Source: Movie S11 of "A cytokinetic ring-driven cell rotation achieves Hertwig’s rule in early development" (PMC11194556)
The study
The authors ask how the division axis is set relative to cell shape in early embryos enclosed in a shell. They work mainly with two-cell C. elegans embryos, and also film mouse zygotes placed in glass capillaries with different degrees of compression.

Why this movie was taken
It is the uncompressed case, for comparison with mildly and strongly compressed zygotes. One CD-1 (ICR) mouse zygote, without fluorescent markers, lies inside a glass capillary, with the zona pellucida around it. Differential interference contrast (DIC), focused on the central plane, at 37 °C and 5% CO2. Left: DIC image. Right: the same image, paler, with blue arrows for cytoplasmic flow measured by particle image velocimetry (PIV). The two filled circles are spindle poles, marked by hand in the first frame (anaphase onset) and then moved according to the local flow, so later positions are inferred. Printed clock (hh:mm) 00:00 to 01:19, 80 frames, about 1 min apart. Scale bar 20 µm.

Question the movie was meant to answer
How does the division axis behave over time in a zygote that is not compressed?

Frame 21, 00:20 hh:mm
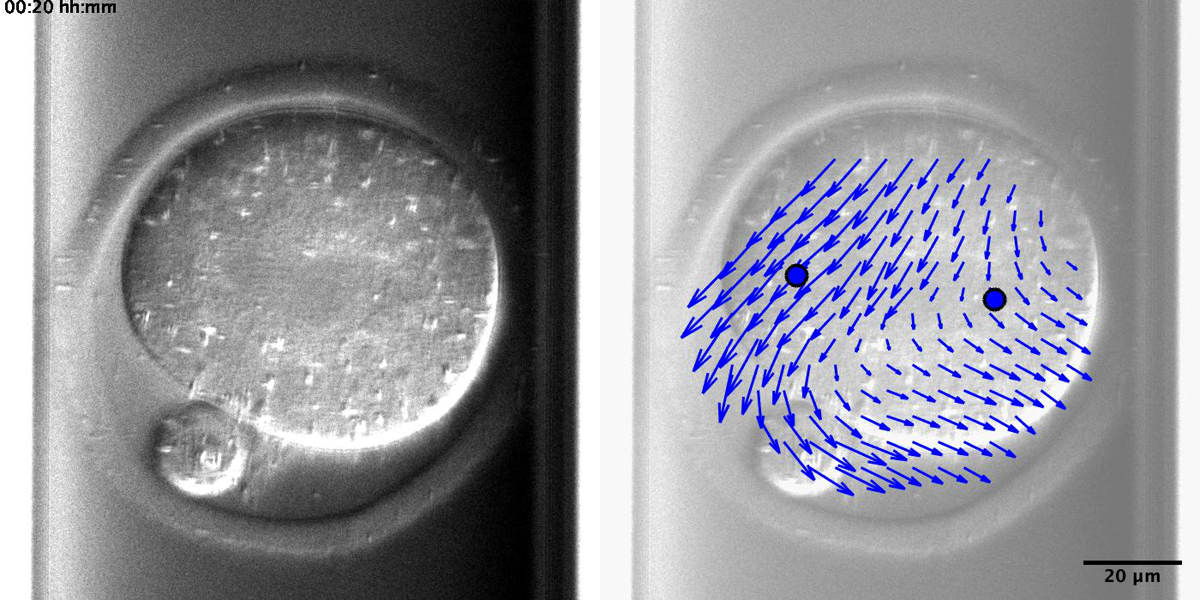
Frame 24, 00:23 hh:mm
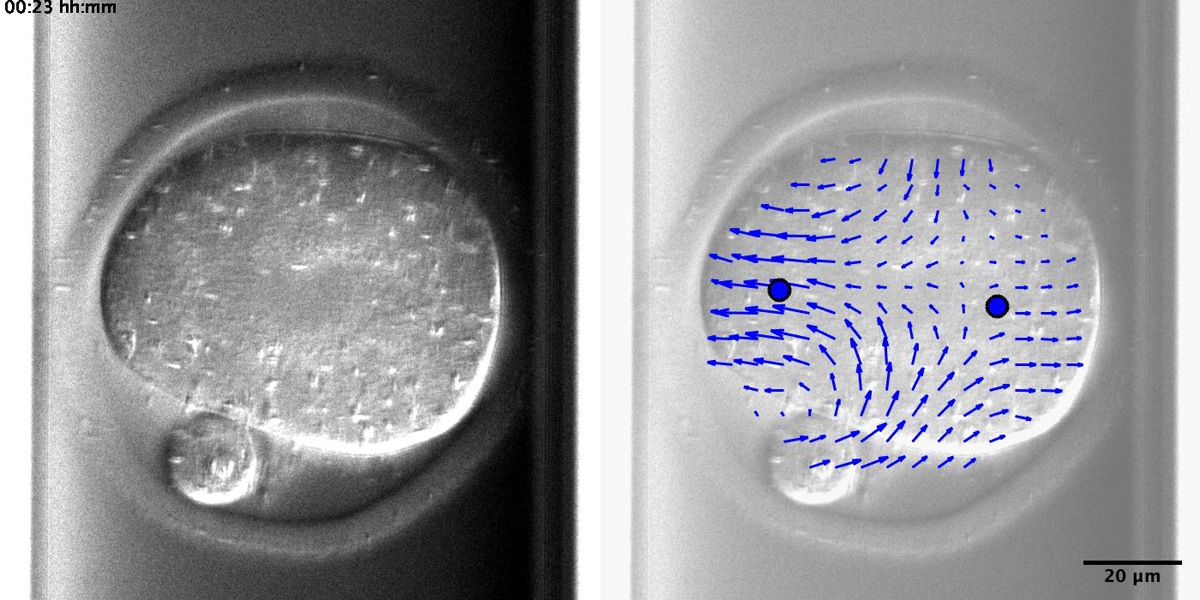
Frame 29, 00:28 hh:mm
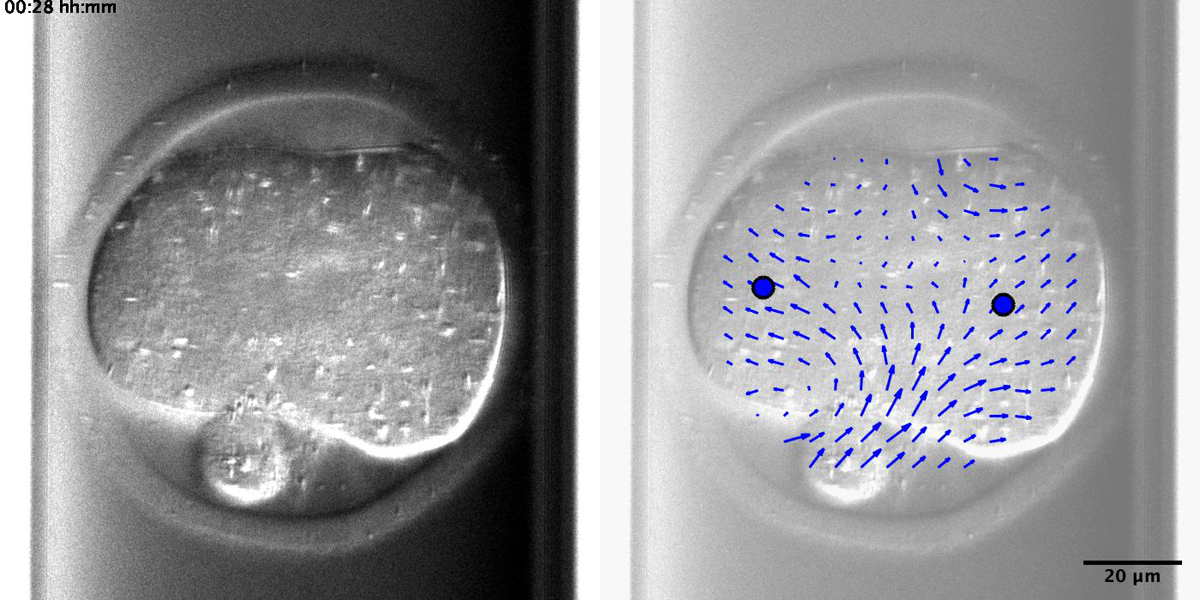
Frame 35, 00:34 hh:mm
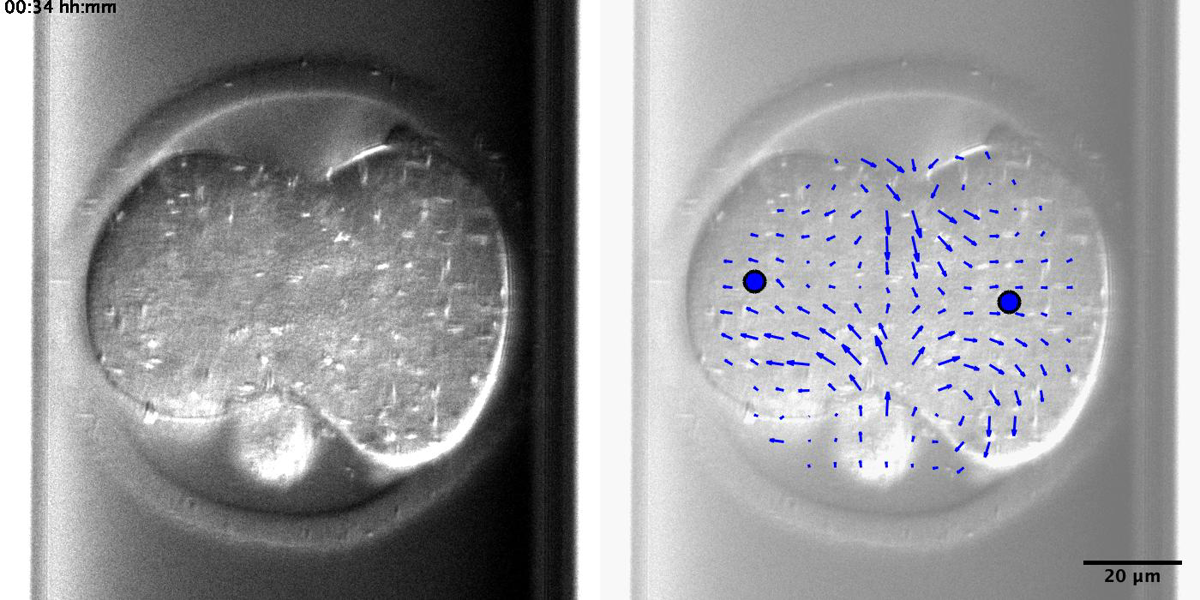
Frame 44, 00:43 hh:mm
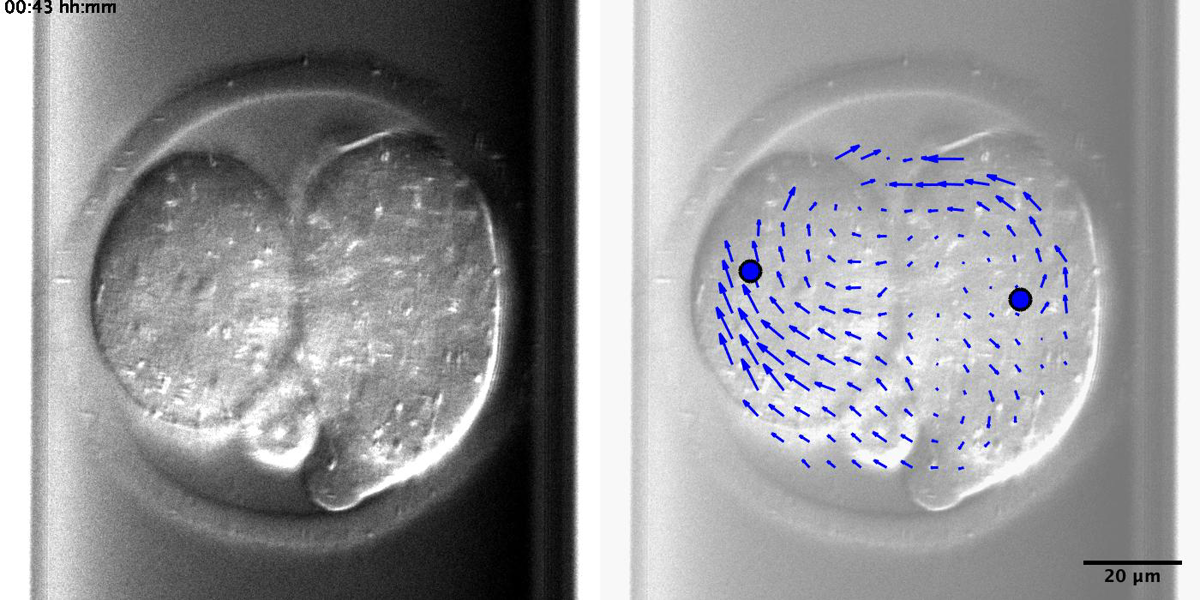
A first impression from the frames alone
The polar body slides into the furrow past granules just beneath the surface. The polar body travels about 12 µm into the furrow mouth, roughly 6 µm in each half of this interval. Granules just beneath the adjoining surface move less than 1 µm along that surface, and farther along the shoulder they move away from the furrow. Bulk cytoplasm therefore does not carry it. Either a thin cortical and membrane layer flows toward the equator over nearly stationary cytoplasm, or the polar body slips or rolls passively into the opening groove. If the first is right, the polar body is a natural bead reporting a surface flow that cytoplasmic PIV cannot see. It would also mean that the polar body's final place on the cleavage plane is partly a result of division rather than a predictor of it.

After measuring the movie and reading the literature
Polar body slides into the first cleavage furrow
In four of four filmed mouse zygotes the polar body on the surface moved toward the division plane past the granules just beneath it, and in two it was seen to enter the furrow; what moves it was not tested.

The cause could not be tested: nothing in these unlabelled movies marks the membrane under the polar body, so a flowing surface layer and passive slip cannot be separated. What is seen is the movement.

The second polar body is a small cell stuck to the zygote. In this embryo it is nearly still for 18 minutes and then, as the cell elongates and furrows, travels into the groove: 13.7 µm between frames 24 and 35. Zona drift is about 1 µm or less along this direction. Six granules above its path move -4.1 to +0.4 µm along the surface, median -0.85 µm, while being pushed inward. Granules on both shoulders move 3-5 µm away from the furrow. The first reader was right, although '<1 µm' fits only three of six granules.

The same direction of slip appears in all three other mouse movies, four of four in total. Polar body (with attached debris in S12 and S13) against granules: 12.3 v -0.7 µm in S12, 3.6 v 0.1 µm in S13, 4.0 v -8.5 µm in S14. Entry into the furrow was seen in two of four, S11 and S12. In S14 most of the slip comes from the cell interior moving away beneath it, and it stays outside. Entry is not inevitable.

Rolling is excluded only early: over frames 20-27 a spot near the edge turns -8° where rolling predicts about 48°. Later the interior blurs, and two weak signs, a 19° turn of adjacent debris and a poor correlation, go the rolling way.

I favour a thin flowing surface layer, about 60%. I lowered this after a repeat test: bare-surface spots in S13 first seemed to move about twice as far as granules below, but in the stricter test one spot moved 3.2 µm against 2.6-2.7 µm. Passive squeezing or holding by the zona, about 25%, remains live.

The polar body's final place is partly a result of division in the two embryos where entry was seen; this says nothing about embryos not counted.

The source paper shows the polar body in stills (Fig. 5; SI Fig. S8; SI Fig. S9), and the passages read do not discuss its movement. The nearest paper opened, PMC6814755, already states for monkey zygotes that membrane flow drives polar bodies into the furrow, and shows attached beads moving there. What is left is mouse, and the measured slip past granules. An older mouse report may exist but was not reachable. A modest new case.

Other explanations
1. Passive slip of the PB into the groove, squeezed or held by zona and daughters: about 25%. For: in S14 the PB moves little while the cell interior moves under it; S13 bare-surface shear is weak. Against: the S11 PB moves while the furrow is still shallow. Slip without rolling does not exclude it.
2. Rolling: about 3% for frames 20-27 (spot bearing). Not excluded for frames 28-35: interior correlation is poor, and its -47° for frames 25-31 (correlation 0.39 v 0.28 with no rotation) and the 19° debris turn go the rolling way.
3. Whole-cell rotation or movement out of the focal plane: about 10%. For: the PB loses interior detail after frame 31; single plane. Against: shoulders separate on both sides and roof granules stay trackable.
4. Drift or tracking artefact: about 2% (zona steady).

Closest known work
PMC6814755 (opened): in monkey zygotes 'membrane flow drives polar bodies and the ICSI site into the furrow'; attached lectin-coated beads also move toward the furrow. Same phenomenon, same proposed cause. Differs: primates, ICSI; no comparison with granules beneath the surface in the passages read. Left as new: mouse, and the measured slip past granules.
PMC5117871 (abstract only): equatorward cortical flow in the C. elegans zygote.
PMC12849310 (abstract only): in detached Dictyostelium the cortex flows while surface particles do not move; this speaks against assuming that attached bodies report cortex.
PMC6562445 (abstract only): cortical flow of a dividing cell moves a neighbour, Dictyostelium.
Hiiragi and Solter 2004 (mouse PB displacement at first cleavage) is recalled from memory and was not found by search; untested, and could remove the species novelty.

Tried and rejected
Whole-PB template tracking: held by static DIC shading. Fixed-template zona registration: hit search limits. Polar correlation of PB interior: often below 0.5, cannot decide later rolling. S12 circle fit after frame 22: radius unstable (34-52 px), so feature tracks used. Granule cluster that seemed to follow the PB by eye: most of it moves 2 µm or less. S13 bare-surface shear as proof of surface flow: weakened by the repeat test, and the left rim gave no usable tracks. Top-side dark blob in S11: possibly a bleb.

